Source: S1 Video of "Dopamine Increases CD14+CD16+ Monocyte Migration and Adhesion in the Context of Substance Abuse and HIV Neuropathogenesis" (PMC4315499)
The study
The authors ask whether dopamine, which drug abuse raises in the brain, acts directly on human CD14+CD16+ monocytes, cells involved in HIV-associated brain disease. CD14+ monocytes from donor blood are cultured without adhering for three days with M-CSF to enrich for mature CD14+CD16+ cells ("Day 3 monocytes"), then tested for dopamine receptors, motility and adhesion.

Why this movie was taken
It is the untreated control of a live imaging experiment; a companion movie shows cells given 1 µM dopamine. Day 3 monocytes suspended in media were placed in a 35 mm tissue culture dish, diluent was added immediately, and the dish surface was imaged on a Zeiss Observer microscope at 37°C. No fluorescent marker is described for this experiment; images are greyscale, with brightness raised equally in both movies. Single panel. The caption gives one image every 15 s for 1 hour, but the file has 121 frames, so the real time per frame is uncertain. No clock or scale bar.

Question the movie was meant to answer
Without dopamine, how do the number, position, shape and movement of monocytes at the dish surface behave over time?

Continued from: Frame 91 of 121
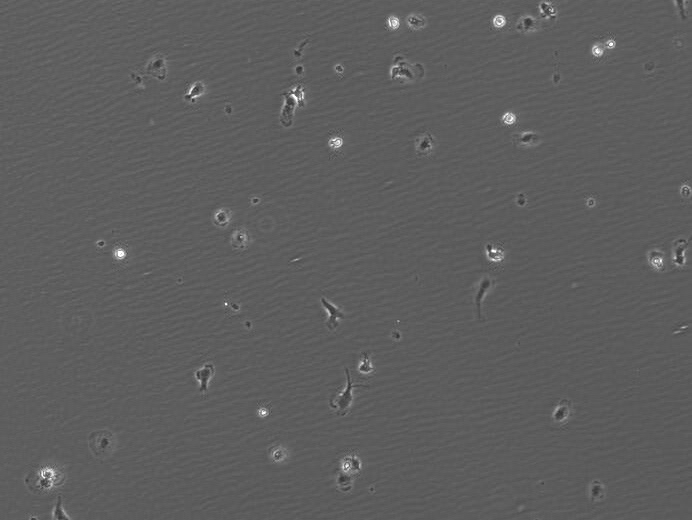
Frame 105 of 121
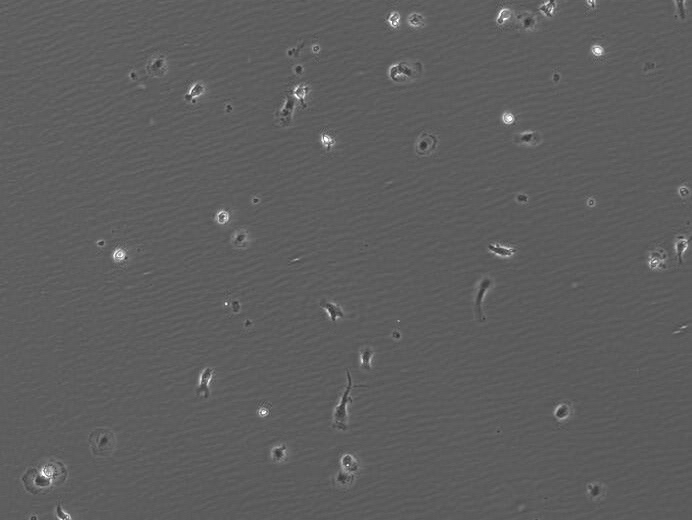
A few monocytes now turn protrusion into short steps, still without dopamine. The partner of the three-cornered cell does it in order: it pushes a broad, thin lobe away from that neighbour and keeps it while the bright, rounded body stays behind. Late in the interval the body darkens and moves up into that space as a short spindle. Actin probably built the lobe, then contraction pulled the body forward once the rear let go. The three-cornered cell goes the opposite way, its body advancing by most of a rounded cell's diameter while its upper tail holds. The right-edge crawler completes its turn, drawing its body up into the new lamella as its old lower front thins to a tail.

The cell above the stalled polarised one flattens early into a sideways spindle and stays that way, so this spreading has outlasted its last attempt. The spindle left of centre grows three arms, then shortens late. At the lower left, two overlapping cells resolve as broad margins spread.

The small ball keeps changing outline but now creeps partly with the drift, weakening my case for amoeboid movement. The bright glider clears the round cell and flows away, uncaptured.

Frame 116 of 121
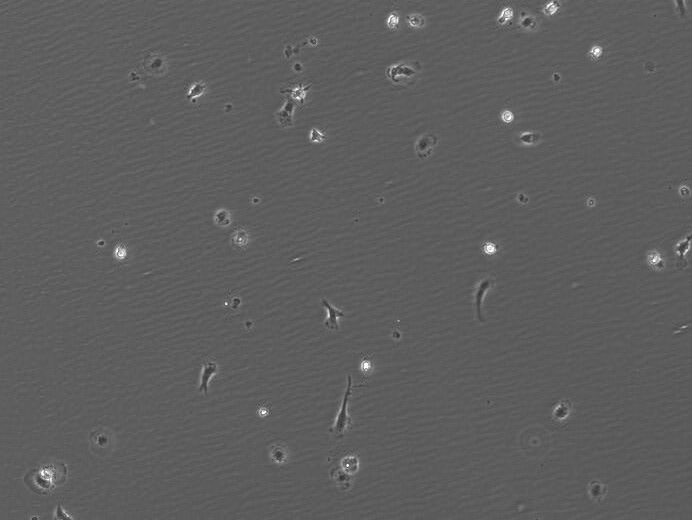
Most monocytes without dopamine are still undoing their spreading as readily as they build it. The cell above the stalled polarised one draws in its spindle from both ends within the first few frames, then tightens into a bright ball, so the spreading I thought had lasted did not. The partner of the three-cornered cell also rounds up progressively and slips back, losing part of the step it had just taken. Actomyosin contraction outpacing adhesion probably drives both collapses. Each ball stays near its former footprint instead of leaving with the current, so some contact probably remains.

The three-cornered cell is an exception. It straightens, and its body advances by another two-thirds or so of a rounded cell's diameter in the same direction as before, against the current, with its tail trailing. That persistence favours true crawling.

Others protrude meanwhile. The spindle left of centre regrows a broad lower lobe by mid-interval and keeps it, the former arch throws out radiating spikes late, and a cell left of centre loses its glare early as it flattens. The small ball reshapes while shifting up and left with the drift, further weakening my amoeboid reading. Faint broad rings show that a few cells remain suspended.

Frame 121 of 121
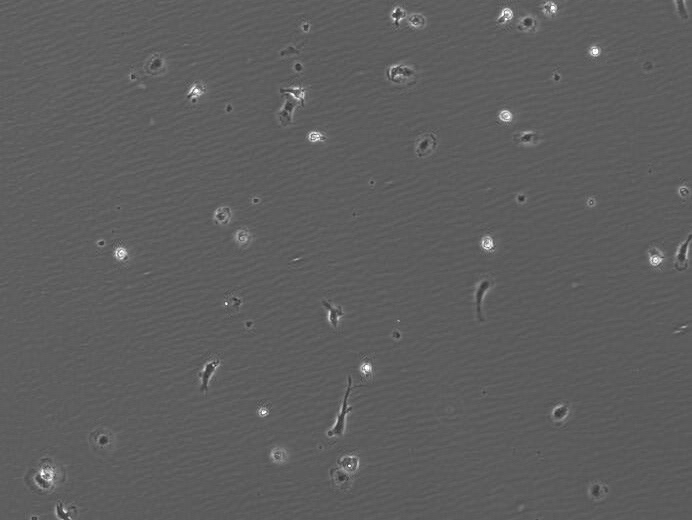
Monocytes without dopamine end the movie as most of them have spent it, exchanging protrusions on nearly fixed footholds. The former arch pulls in most of its spikes late and becomes a ragged bar against its neighbour, so those were short-lived actin probes. A bright, rounded cell at the top does the reverse, losing its glare within about three frames and flattening with short, dark projections. The three-cornered cell now hardly advances, keeping its long upper tail while knobs form along its side and lower end, and the spindle left of centre narrows the lobe I said it kept. A flat cell below centre brightens within two frames and stays brighter, probably retracting, while the right-edge crawler gains a broader lower end.

Both contracted balls remain near their footprints, supporting residual contact. By contrast, a faint ringed cell crosses steadily up and left, over attached cells, and leaves without landing.

This control shows that settling, spreading and reversible polarity need no added dopamine. Sustained directional crawling stays rare, with the three-cornered cell its clearest case, and any effect of dopamine must be judged against this activity and the current.

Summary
Monocytes in suspension sink to the plastic, drift with the medium until they grip, then probably use actin to flatten and reach out. In frames 1–12, compact cells settle while a current, which swings from up-right to up-left over about frames 4–7, slides weakly held ones; some already form brief protrusions. Flattening then spreads through the population: cells with bright glare fall from all of about 27 at frame 5 to about a third of 29 at frame 22. From frames 13 to 49 several elongate into bars, spindles and stalks, and one right of centre develops a broad front and narrow tail. Its body creeps nearly two cell diameters by about frame 63, stalls, and loses its lamella by frame 81. From about frame 35 the balance shifts back: cells alternately spread, retract and round up near their original footholds, and about 21 of 35 show glare at the end; actomyosin contraction probably drives the collapses. A few cells travel. The three-cornered cell moves about three rounded-cell diameters against the current over frames 72–116, its tail trailing; its partner steps the other way by frame 105, then slips back; and a crawler at the right edge reverses its front and rear (frames 82–97). At one image per 15 s the file would span 30 min; if it covers the stated hour, intervals are about 30 s.

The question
Partly answered. Without dopamine, monocytes accumulate mainly in the first dozen or so frames, from about 25 focused cells to 30, then reach about 35 through late arrivals and cells entering from the sides. Positions then change little: of 19 cells followed from frame 13 to 121, 16 finish within half a cell diameter of where they began. Shape changes most, from round (frame 1) to flat (13–25) to a mixture of spindles, discs and bright balls (72, 121). Movement is chiefly protrusion and retraction, with rare crawling; early displacement is largely current. Missing scale, uncertain timing and one field prevent absolute rates, and the counts are approximate. The companion dopamine movie starts denser (about 35 cells) and ends near 68, and its cells also lose and partly regain glare. With one field each and unequal starts, the pair cannot show by itself that dopamine caused the difference.

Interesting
1. Rounded monocytes often stay near their footprints and may spread again, as above the stalled polarised cell (frames 72–121), while the population as a whole rounds up after its early flattening. Fixed debris keeps its contrast, so focus is an unlikely cause. Weak adhesion could be cycling against contraction. The cycling is clear, its mechanism a guess. Test with interference reflection microscopy, an actin reporter, myosin inhibition, and ICAM-1 or fibronectin coatings.

2. Neighbouring monocytes diverge: some stay round, flat discs while others become spindles (frames 72, 121). Maturation or CD16 level might set this, but chance or cell health could too. The divergence is clear, its link to subtype unknown. Stain the same cells for CD14, CD16 and dopamine receptors after imaging.

3. Small dark bodies become more numerous on the plastic, and some hold still while others drift. They could be platelets, cell fragments or small cells; platelets could alter monocyte adhesion. The increase is fairly clear, their identity unknown. Test with CD41 and annexin V staining, and platelet depletion.

